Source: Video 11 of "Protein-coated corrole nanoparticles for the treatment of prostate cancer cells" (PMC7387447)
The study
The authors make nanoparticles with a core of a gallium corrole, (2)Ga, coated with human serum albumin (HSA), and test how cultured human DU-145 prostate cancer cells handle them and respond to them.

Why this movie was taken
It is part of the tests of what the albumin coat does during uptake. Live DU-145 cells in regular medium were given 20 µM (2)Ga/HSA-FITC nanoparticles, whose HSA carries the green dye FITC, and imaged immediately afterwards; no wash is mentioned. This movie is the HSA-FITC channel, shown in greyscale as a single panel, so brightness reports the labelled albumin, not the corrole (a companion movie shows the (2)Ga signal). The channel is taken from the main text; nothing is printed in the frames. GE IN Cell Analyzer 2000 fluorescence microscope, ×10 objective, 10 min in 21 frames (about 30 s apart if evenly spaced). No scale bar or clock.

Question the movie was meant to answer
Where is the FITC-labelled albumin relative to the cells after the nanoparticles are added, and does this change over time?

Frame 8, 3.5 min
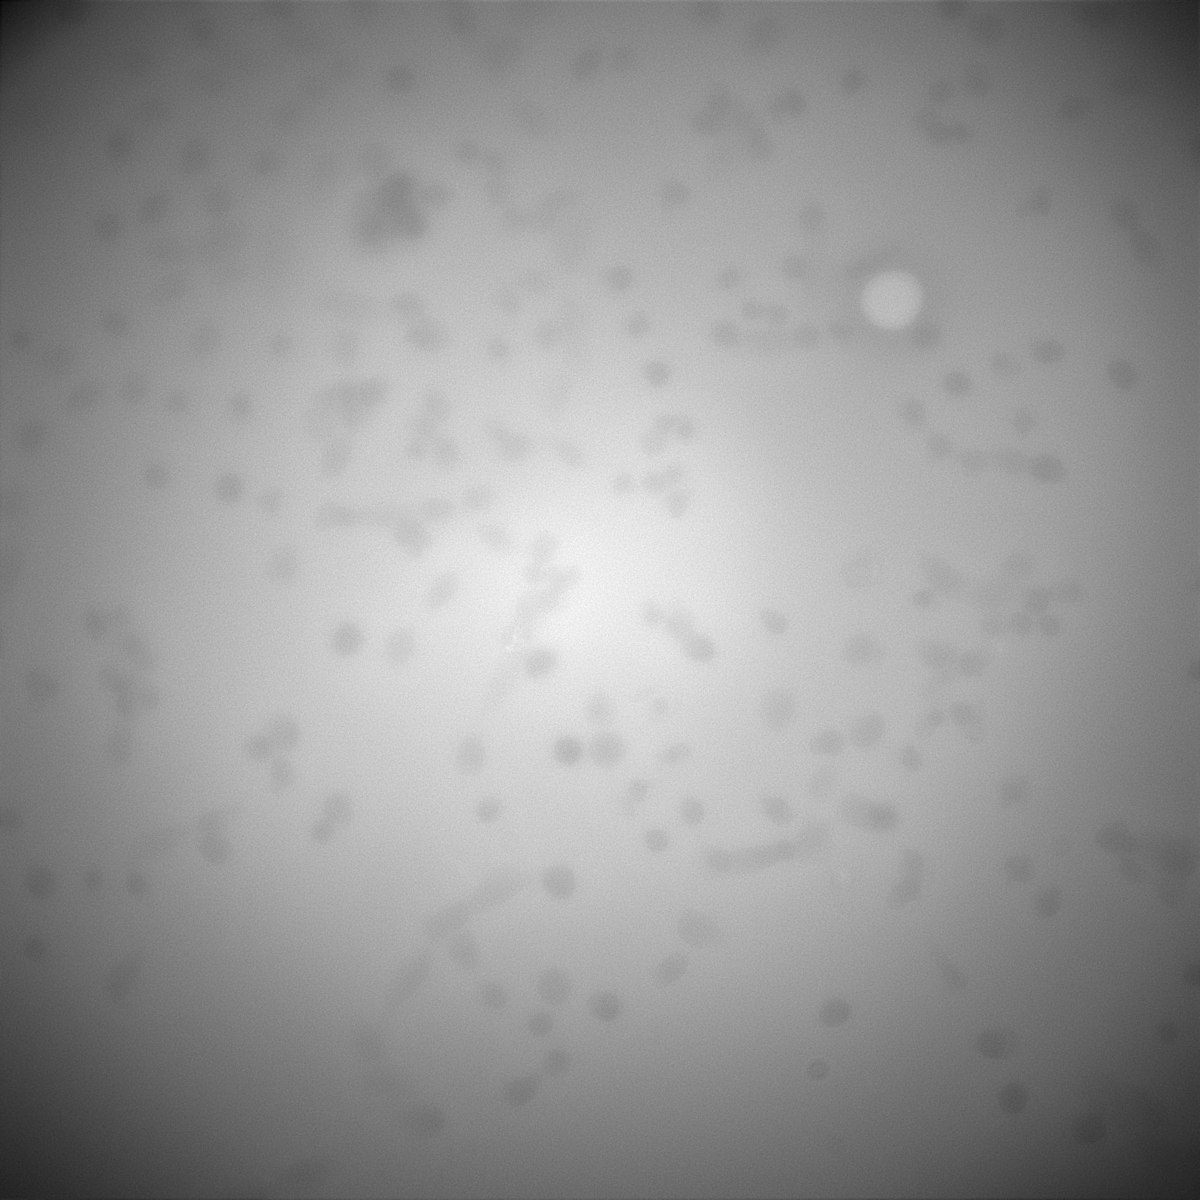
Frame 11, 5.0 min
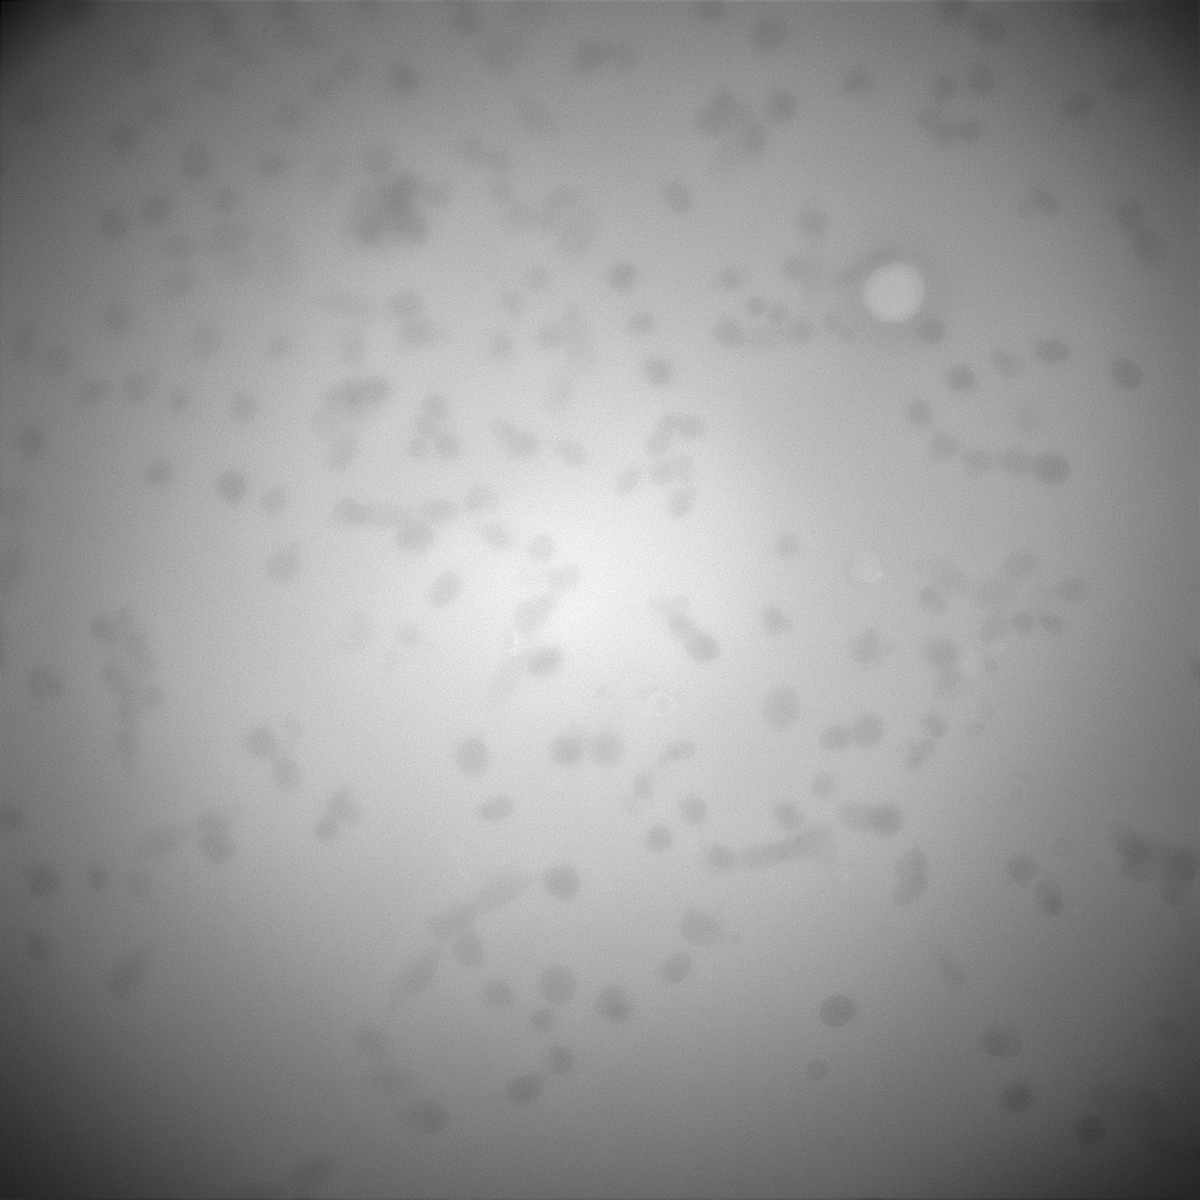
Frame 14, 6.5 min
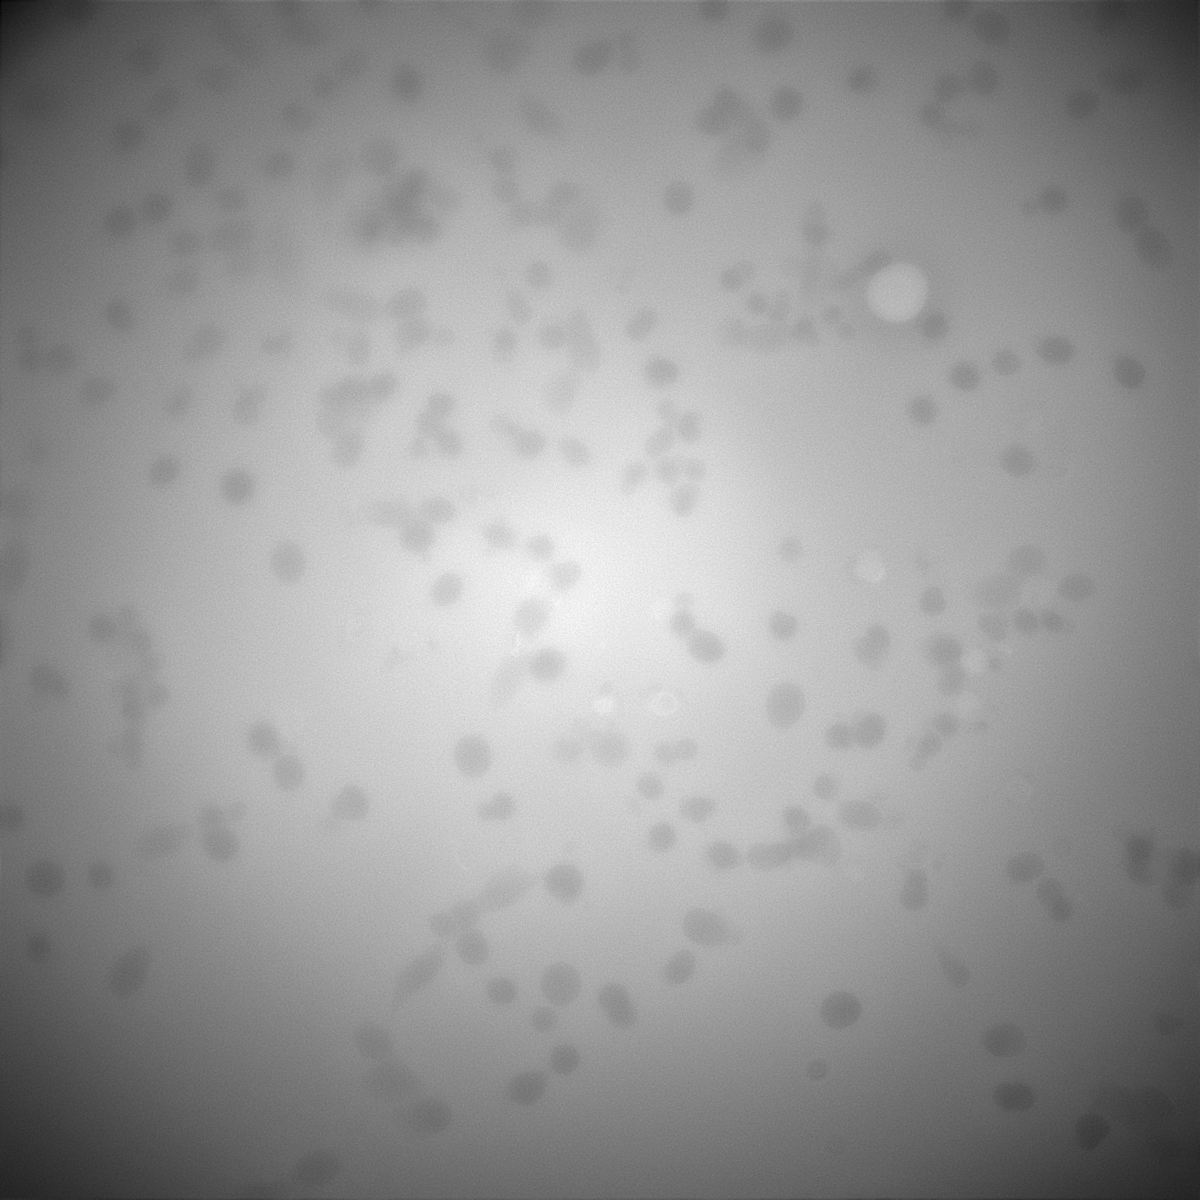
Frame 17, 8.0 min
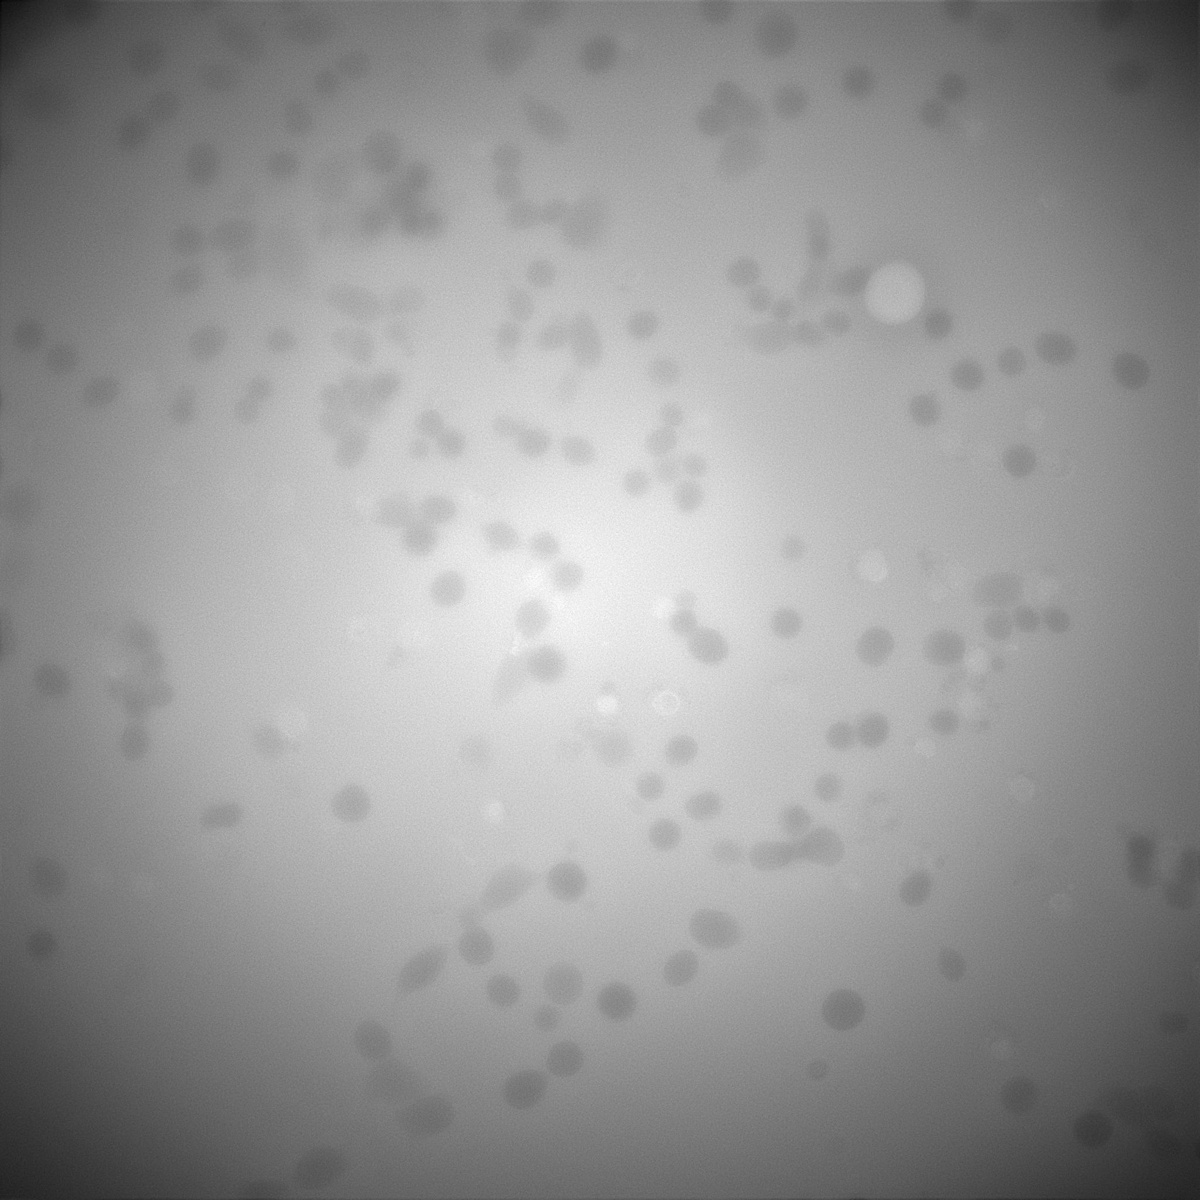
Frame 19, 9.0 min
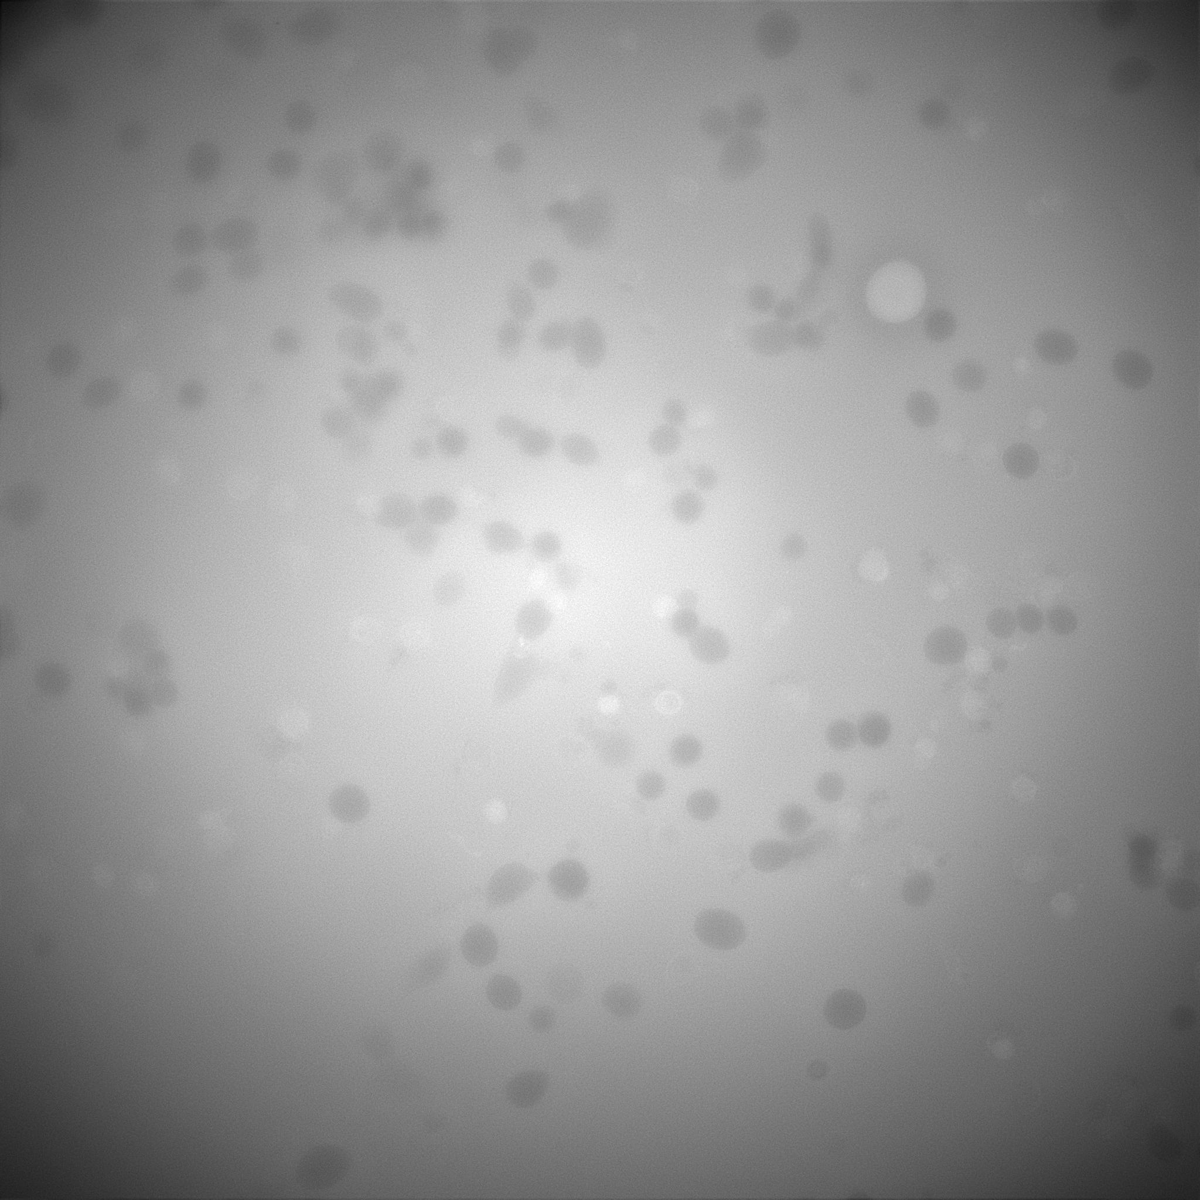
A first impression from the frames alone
Most of the culture loses its barrier to albumin within ten minutes, each cell abruptly and at its own time. The frames show dark, albumin-excluding cells losing contrast one by one, usually within one or two 30 s steps. By the earlier count, about 12 of 197 cells had failed by 5.0 min, 66 by 8.0 min and 144 by 10.0 min. Albumin is too large for small ion-permeable pores, so the abrupt loss suggests gross membrane rupture. The movie was meant to follow uptake of the coat, yet the dominant event looks like rapid lytic injury. Albumin found inside these cells later could then be misread as uptake. The accelerating count with a lag suggests damage building up to a threshold, not a constant hazard; that is inference.

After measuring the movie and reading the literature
Treated cells suddenly fill with labelled albumin
In this one field, 55 of 86 trackable prostate cancer cells stopped excluding the green albumin label between 5 and 10 minutes after the corrole particles were added, mostly within a minute and never reversing, which looks like loss of the outer membrane barrier rather than ordinary uptake.

Tests still missing come first: no impermeant dye, no FITC-albumin-only control, no free-FITC check and no violet-free repeat exist among these movies. Rupture and its cause are therefore inferred.

What is seen: DU-145 cells appear dark in fluorescent albumin because intact cells keep it out. Of 86 trackable inner cells, 55 (64%) lost exclusion between 5 and 10 min, 31 did not, and 0 of 50 recovered. Most change within one or two 30 s frames; a minority are slower. Cells brighter than medium rose from 0 at 4 min to 51 at 10 min. Brightness and position are stable. The first reader's 73% and early failures were not reproduced.

Detachment or defocus is unlikely. Ghosts stay where the cells were. In the same-field (2)Ga movie, 48 of 48 failing cells gain signal relative to cells not yet failed. In a separate confocal movie, 4 traced cells fill, nuclear region included, to above medium level while their corrole signal stays. There it begins at about 22 min and most cells remain dark.

The best reading is membrane barrier loss during swelling necrosis. Swelling itself is modestly supported: about 13% area growth in 27 followed cells, with a larger population trend that focus may inflate. Small labelled fragments rather than whole albumin are not excluded.

Two parts of the first interpretation are weaker. The lag excludes a constant hazard from time zero (Weibull shape 4.9), but gradual delivery or cell differences fit as well as a damage threshold, and starting corrole signal did not predict failure. Light may contribute: this field was also imaged with violet light, which the authors show speeds injury. Yet failure did not follow brightness across the field, and Fluo-8 movies with or without violet pulses showed no mass dye loss, though they are saturated and my detector missed one visible loss.

The paper already reports rapid necrosis and membrane destabilisation. It says albumin fluorescence 'appeared after 15 min' and uses the delay to argue for release outside the cell. Corrole in with albumin out is indeed seen first. The later green signal, however, looks like barrier loss, and here starts before 10 min. Fig 6b shows medium as black, hiding exclusion. The nearest outside result is light-driven tetrapyrrole necrosis within minutes. This is a new case of a known kind, useful as a correction to how the albumin signal is read.

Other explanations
1. Detachment or focus change (about 4%). For: early frames do show a focus shift and rounding. Against: ghosts stay put, (2)Ga signal rises in 48 of 48, confocal repeats it.
2. Endocytosis of the coat (about 3%). Against: whole-body filling in 30-60 s, including the nuclear region in S8, not puncta.
3. Free FITC or small labelled fragments entering through smaller pores, rather than whole albumin (about 20%). For: no purity test of the label was found, the nuclear region fills, and Fluo-8 movies show no mass loss of a small dye. Against: none decisive; untested.
4. (2)Ga bleed into the FITC channel (about 5%). Against: (2)Ga-positive cells stay dark in FITC in S8/S9.
5. Damage threshold versus gradual delivery or cell differences. A constant hazard from time 0 is excluded, but all of these give a lag. Failure time was unrelated to starting (2)Ga contrast in 86 inner cells (rho 0.07, p 0.52) or to starting FITC depth (rho -0.15, p 0.16), although a cruder comparison including edge cells had early failers higher in (2)Ga (0.029 against 0.010). Neighbours not clearly synchronised (p 0.10). Cannot tell.

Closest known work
Nearest opened: PMC7387447 (source): same cells and agent, necrosis at 4 h, minutes-scale blebbing. Left as new: single-cell timing of albumin-label entry, and its start before 10 min.
Nearest outside the source, opened passages: PMC2939899: tetrapyrrole photosensitiser plus light makes cells PI-permeable within 3-4 min, 76% by 5 min after light, under 5% without light. Same rapid multi-membrane necrosis; differs in agent, deliberate light and small dye.
PMC8720079 (opened passages): FITC-dextran influx as a readout of permeabilisation in lytic death; different death route.
PMC6381154 (opened passages): earlier corrole/protein particles in DU-145, uptake over hours; no rupture in the passages read.
Abstract only: PMC10657445, swelling activates NINJ1 permeabilisation; PMC8167089, ferroptotic pores with calcium rise before bursting.

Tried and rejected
Single-cell illumination dependence: none (rho 0.07, p 0.50). Dependence on earlier (2)Ga contrast: none in inner cells, despite a difference in a cruder comparison. Neighbour synchrony: p 0.10. Swelling in individually followed cells: only about 13% over four frames, weaker than the population trend. Automatic Fluo-8 loss detection: 0 of 24 in both movies, but signals are saturated and it missed the one spindle cell visibly losing dye in Video 2, so it failed its positive case and that zero is weak. Phase correlation between channels failed; registration rests on shared cells, the bubble-like disc, and 47 of 47 failed cells being (2)Ga-positive at their FITC position. Frame 1 bright blobs (18) are probably focus halos. The large bright disc from frame 7-8 was excluded.

